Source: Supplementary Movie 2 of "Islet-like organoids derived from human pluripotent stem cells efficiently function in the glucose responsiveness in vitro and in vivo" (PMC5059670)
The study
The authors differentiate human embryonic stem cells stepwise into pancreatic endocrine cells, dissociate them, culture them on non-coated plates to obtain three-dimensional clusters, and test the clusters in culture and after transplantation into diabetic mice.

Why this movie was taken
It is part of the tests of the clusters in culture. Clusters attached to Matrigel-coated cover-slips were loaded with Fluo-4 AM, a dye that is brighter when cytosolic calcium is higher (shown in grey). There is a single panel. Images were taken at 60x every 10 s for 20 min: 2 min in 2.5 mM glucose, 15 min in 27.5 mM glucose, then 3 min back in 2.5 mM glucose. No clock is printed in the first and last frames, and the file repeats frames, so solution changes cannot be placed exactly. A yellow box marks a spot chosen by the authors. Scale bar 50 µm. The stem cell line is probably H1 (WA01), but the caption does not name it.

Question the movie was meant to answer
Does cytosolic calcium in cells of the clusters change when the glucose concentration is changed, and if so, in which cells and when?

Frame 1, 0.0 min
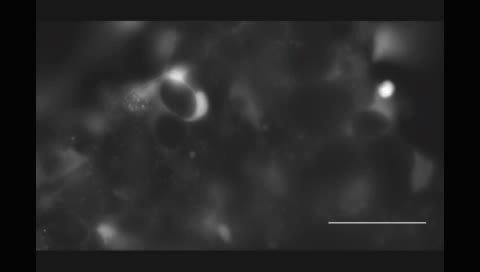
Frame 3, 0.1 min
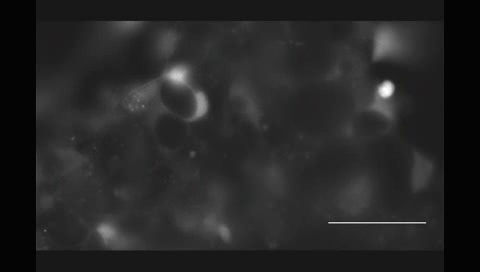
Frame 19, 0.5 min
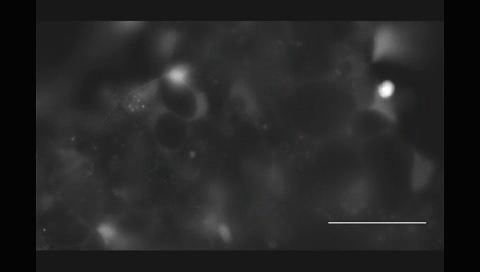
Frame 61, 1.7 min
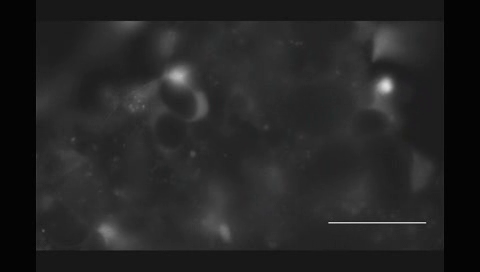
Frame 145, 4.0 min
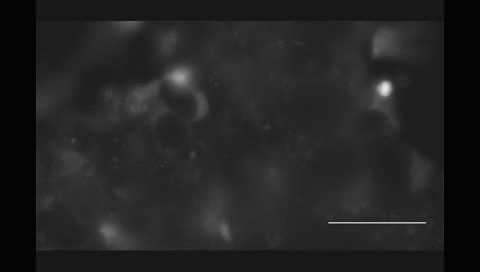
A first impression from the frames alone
Opposite sides of the cluster move toward each other, as if it is slowly contracting. Seen: cells on the two sides drift in opposite directions, so stage drift alone cannot explain it. The cap and a bright near-edge cell shift inward by several µm. The intense sphere and the cell next to it at the opposite free edge shift the other way by a similar amount. By eye on the contact sheets, the cap-to-sphere distance shortens by roughly 8 µm in about 105 µm. Most of this occurs by about 14 min and it does not visibly reverse at the end. A small stationary-looking speck between them moves less. Inference: the attached cluster may be compacting through actomyosin tension or losing grip on Matrigel. Osmotic shrinkage from 25 mM added glucose is possible, but it would probably be smaller and should reverse. Contraction would also contaminate every fixed-region calcium trace. Focus drift through a domed cluster is the main alternative.

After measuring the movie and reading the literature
Two sides of cell cluster creep closer together
During a 20-minute calcium recording of one stem-cell-derived endocrine cluster, cells on its two sides crept about 3 to 9 µm closer together; most of this creep began before glucose was raised and it did not reverse when glucose was lowered, and its cause is untested.

What cannot be tested comes first. This is one cluster in one movie, in one focal plane, without a constant-glucose, osmotic, unlit or myosin control. Cause and mechanism stay open.

The approach of the two sides is there. All 10 left landmarks moved right, all 4 right-edge landmarks moved left, the 4 central ones were mixed, and all 24 left-right pairs shortened by 3.1-8.9 µm; the burnt-in scale bar stayed within 0.11 µm. The cap-sphere pair chosen by the first reader is the extreme case (106.4 to 97.5 µm), and the sphere also jumps about. The movement is not a uniform contraction: there is no significant shortening in y, two of fifteen listed pairs lengthen and central specks barely converge.

Is it focus? On the left, mostly not. Five of five sharp puncta moved right, a punctate pattern in one cell moved as a block, and sharpness dipped and recovered while displacement grew. On the right the case is weaker. Objects there lost sharpness, only one broad punctum passed tracking and matched-focus fits were not distinct. Lifting or rounding of that edge, or some focus effect, cannot be separated from in-plane shortening.

Is it glucose? Mostly not as the start: 23 of 24 pairs were already shortening between 0.5 and 2 min, and after 17 min no pair lengthened faster than 0.12 µm per minute. But only 13 of 24 pairs fit an onset before 2 min. The other 11 all involve the sphere or the cell beneath it, and that cell moved mainly between 7 and 14 min. A later, glucose-related part at that edge is not excluded. Washing, cooling, light or ordinary compaction are plausible triggers; the listed imaging buffer lacks calcium chloride, perhaps by omission. Myosin tension is inference.

Does it spoil fixed-region traces, as the first reader feared? Not every one. Of seven regions, the cap (0.44 fixed, 0.84 followed) and sphere (0.22, 0.50) differ strongly, four differ little to moderately, and the cell below the sphere differs the other way (0.72, 0.58). The authors' boxed spot is elsewhere and was not tested.

The paper does not mention the movement. Islet movement and shape change during calcium imaging are a recognised nuisance (PMC4390334; PMC13124488). What is left is a measured example: modest and mainly technical.

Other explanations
1. Stage drift: excluded as the whole cause by opposite motion.
2. Focus drift through a domed cluster: about 10% for the left, about 25% for the right edge. For: right-edge blur, one widefield plane, little sharp texture there. Against: rigid shift of puncta on the left, blur-only simulation. The simulation blurs a flat image and cannot mimic slanted cells entering focus.
3. Osmotic shrinkage from 25 mM glucose: about 5%. Against: motion before 2 min, no clear swelling after 17 min. For: late part at two right-edge landmarks.
4. Glucose- or calcium-driven contraction: about 10%, same evidence; not tested against calcium cell by cell.
5. Trigger, given real motion (inference, not separable here): settling after wash, cooling or ordinary compaction about 45%; light about 20% (PMC4686977 found force relaxation first and shape change at 15-30 min); low extracellular calcium about 20% (the Tyrode recipe lists no CaCl2 while the secretion buffer lists 2.5 mM; may be an omission; PMC1444913 shows contractile actin rings within 1 h of calcium depletion).

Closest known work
Nearest: PMC4390334 (opened), islet calcium imaging; says subtle islet movement and morphology change during imaging matter and were corrected with StackReg. Same: shape change during islet calcium recording. Left as new: only a measured, converging displacement and its time course in one attached stem-cell-derived cluster.
PMC13124488 (opened): islet protocol, rigid XY registration and Z drift on glucose addition; rigid registration cannot remove two-sided approach.
PMC10008632 (opened): attached smooth muscle sheets retract and round into clusters, slowed by blebbistatin, over hours to days.
PMC4686977 (opened): illumination and fibroblast contractility. PMC1444913 (opened): calcium depletion in epithelial cells. PMC8718804 (opened): blue light and motility, no retraction result found in the passages read. PMC4280886 (abstract only): motion-corrected calcium imaging in myometrium.

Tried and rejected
Uniform contraction or magnification change: rejected. A single sharp onset at 2 min for all pairs: not supported; my first claim, from three pairs, that onset precedes 2 min was too broad, as 24 pairs gave 13 to 11. A first version of that test returned no output. Segmentation of Supplementary Movie 1 failed, numbers not used. Triangular cell: right edge moved about 1 px while left edge moved 8 px, so its shift is partly a shape or blur change. Fixed-region contamination: large in 2 of 7 regions, smaller or absent in 4, opposite in 1.

